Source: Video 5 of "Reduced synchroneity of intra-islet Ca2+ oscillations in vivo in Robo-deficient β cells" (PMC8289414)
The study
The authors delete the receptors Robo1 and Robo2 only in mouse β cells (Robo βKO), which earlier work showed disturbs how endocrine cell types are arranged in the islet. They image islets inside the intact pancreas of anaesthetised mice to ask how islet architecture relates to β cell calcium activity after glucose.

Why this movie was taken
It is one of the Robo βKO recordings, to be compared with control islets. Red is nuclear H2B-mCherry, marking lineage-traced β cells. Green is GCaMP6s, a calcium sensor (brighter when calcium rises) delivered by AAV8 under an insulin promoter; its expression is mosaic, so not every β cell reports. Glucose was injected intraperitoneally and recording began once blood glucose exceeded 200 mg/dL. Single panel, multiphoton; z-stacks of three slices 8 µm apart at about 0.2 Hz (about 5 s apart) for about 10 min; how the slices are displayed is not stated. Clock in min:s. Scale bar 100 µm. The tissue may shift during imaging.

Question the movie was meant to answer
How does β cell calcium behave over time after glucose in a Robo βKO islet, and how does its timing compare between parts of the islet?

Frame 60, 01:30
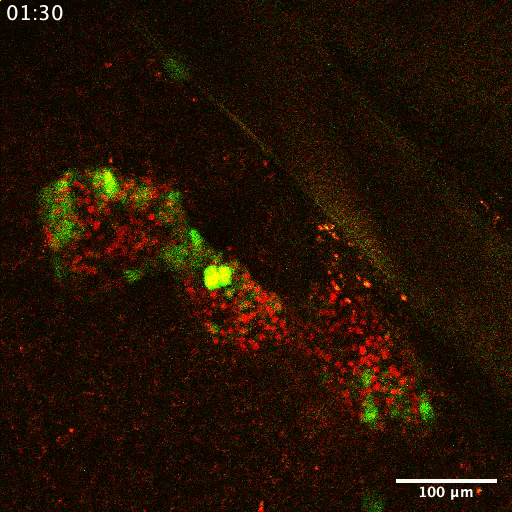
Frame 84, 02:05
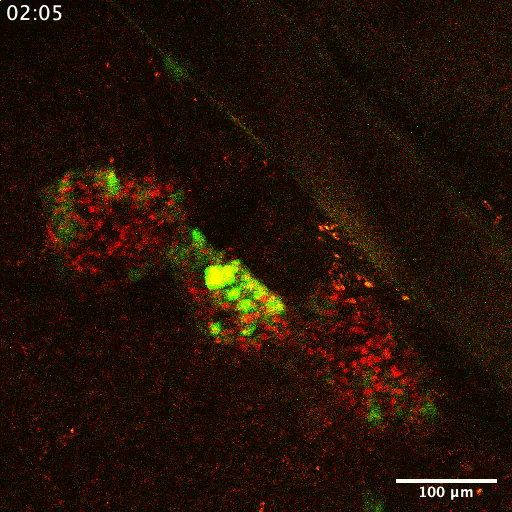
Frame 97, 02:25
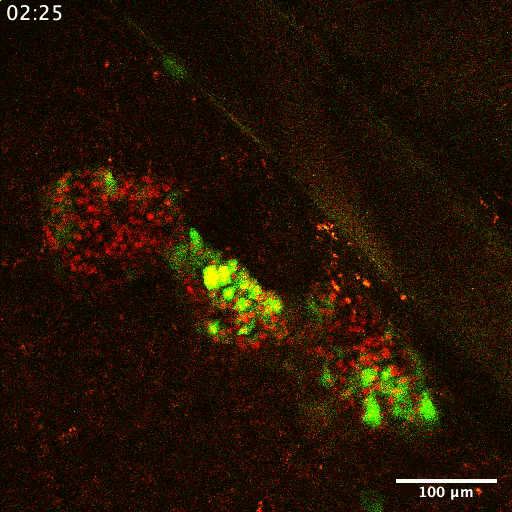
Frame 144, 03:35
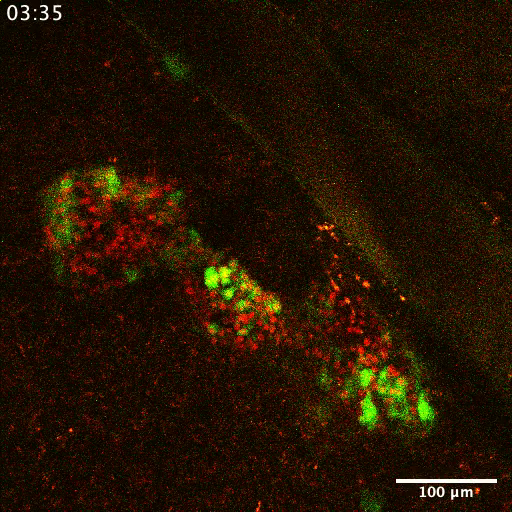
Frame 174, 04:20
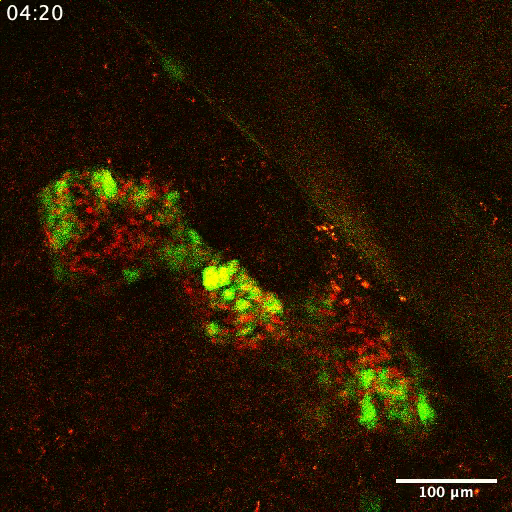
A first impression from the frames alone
The edge of the active zone moves from cycle to cycle and once passes between two touching cells. Seen: at 01:25-01:40 and again at 09:15-09:55 the edge lies on the middle-lobe side of the pair, so pair and bridge are on beside a quiet middle lobe. At 06:30 it runs between the pair's two cells, the inner one high and the bridge-side one still low for about 10 s. At 07:00-07:35 it lies at the end-lobe margin. A missing anatomical contact, the simplest consequence of disturbed islet architecture, would give a fixed boundary. Inference: the limit may be set by the state of excitability, with near-threshold interface cells recruited from either side, rather than by absent junctions alone.

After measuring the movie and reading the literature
Two border spots switch between neighbouring islet regions
In one mouse islet whose parts pulse with calcium out of step, nearly all the labelled tissue keeps to one part, but one cell at one seam and a cell-sized spot at another follow one neighbour at one time and the other neighbour at another, so the border shifts by about one cell rather than roaming.

After glucose, the parts of this one Robo βKO islet pulse out of step. Drift-corrected traces from 120 true time points separate four territories: end lobe, bridge, middle lobe and far lobe, with correlations from -0.43 to 0.51. The first reader saw the active edge move along the bridge and once split two touching bright cells. Separate slices and coupling tests do not exist here, and no sister movie could repeat the test.

The split is real, once. At 06:30 the middle lobe rises (381-385 s), then the inner bright cell (388 s), and 10 s later its touching neighbour (398 s) and the bridge (401-403 s). In the first cycle the order is reversed: bridge and both bright cells at 80-85 s, middle lobe at 108-114 s. The second upstroke is nearly simultaneous and tells nothing. So the inner cell rose once with each side. When the middle lobe falls near 540 s, pair and bridge stay up, although the outer cell dims behind a saturated display.

The wider claim needs trimming. The outer bright cell follows the bridge on three of three upstrokes. Only one cell-sized patch at that seam, the inner bright cell, is active with either side alone. The 'end-lobe margin' edge is another, standing seam. Fixed territories explain most of what was seen.

Could that cell be two? Its least saturated pixels reach 101 with the bridge alone, 107 with the middle lobe alone and 125 with both, far below the sum; outline and footprint are similar, though the early footprint matches less well. A maximum projection of two matching cells is not excluded. A spot at the end-lobe/bridge seam is a second test: 83 at 230-250 s and 29 at 365-390 s, with the end lobe equal (71), bridge core 43 and 30, and a stable nuclear pattern. A fixed mixture fits neither; a third window does not discriminate, and the spot dips once alone.

The best reading is weakly coupled domains with interface spots recruited by whichever side fires first. The excitability idea is partly supported, but weak seams are still needed. Gap junctions and refractoriness are untested.

The paper reports spatially distinct areas, not switching cells; it discards saturated areas and uses one whole-recording correlation, and no figure viewed is identified as this movie. Wave direction is already known to change between oscillations. What is left as new is the interface spot changing partner, in one islet.

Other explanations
1. Overlapping layers: R is two cells, each fixed to one lobe (the reader's refutation). About 0.18. For: z display unstated, three slices 8 µm apart. Against: sub-additive amplitude, same outline and footprint. A maximum projection of two equally bright, co-outlined cells is not excluded for R. Fixed layers do not fit the end/bridge patch.

2. Fixed boundaries only, the moving edge being an effect of phase differences. Right for nearly all labelled tissue and for the 'end-lobe margin' claim; wrong for R as displayed and for the (178,255) patch. About 0.1 as a complete account.

3. Interface spots as small independent oscillators coinciding with neighbours by chance. About 0.13. For: the patch's own dip at 160-170 s; only two informative upstrokes for R. Against: each of R's three up-steps falls within about one frame of a neighbour's.

4. Artefact (drift, focus, saturation, bleed-through). Below 0.05 for the switch itself. Drift corrected; red pattern stable at the patch. Saturation does make the last minute look more all-or-none than it is for L.

5. Shared glucose, blood-flow or nerve drive. Low, not tested here: touching cells about 14 µm apart differ for 10 s and the order reverses. The paper reports similar 2-NBDG arrival in Robo βKO and control islets.

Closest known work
Nearest: PMC11820133 (passages opened), 3D light-sheet of islets; leader cells change between oscillations and the wave axis rotates substantially in 57% of 25 islets. Same: order and direction of recruitment vary from cycle to cycle. Differs: islets treated as one wave, not separate domains with an interface cell changing partner. Left as new: only that last point.

PMC8289414 (source, passages opened): same islet type and distinct domains; no switching interface cells.

PMC5743929 (passages opened): waves of variable size; confined regions of raised excitability launch waves whose reach depends on neighbours' metabolic state and local connectivity. Same: a state-dependent limit to spread. Differs: slices, no named boundary cell.

PMC9240343 (review, passages opened): local-to-global waves with glucose; lobular human islets with possible bottlenecks between segregated subregions. Differs: no cell-level border tracking in the passages read.

PMC3585390 (passages opened): functional links rewire over time; no border cell.

PMC4154652 (passage opened): network model in which coupling probability sets how far suppression spreads.

PMC10803032, PMC8118513: seen in search results only, not opened.

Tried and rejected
Edge roaming over the whole bridge: rejected, L and bridge core keep one allegiance. Additive two-layer overlap at R: disfavoured on the least saturated pixels. Fixed end+bridge mixture at (178,255): does not fit. Focus change between those windows: not supported. Switching patch at the middle/far seam: none found. My 'end-only' class map at the end/bridge seam used a wrong third window and is discarded; traces and a check replace it. Pixels just west of the patch, (248-255,168) in y,x, deviate the same way (71-90 observed vs 57-67 fitted, then 38-41 vs 51-61), so the patch may be more than one cell; a point farther into the bridge, (255,200), deviates little. Whole-recording templates are unreliable for saturated R and L (0.84 and 0.82 with bridge), so event times and less saturated pixels were used. Video 4 cells correlated >0.6 with two clusters (19 of 75) are not evidence, because the clusters themselves correlate up to 0.55.

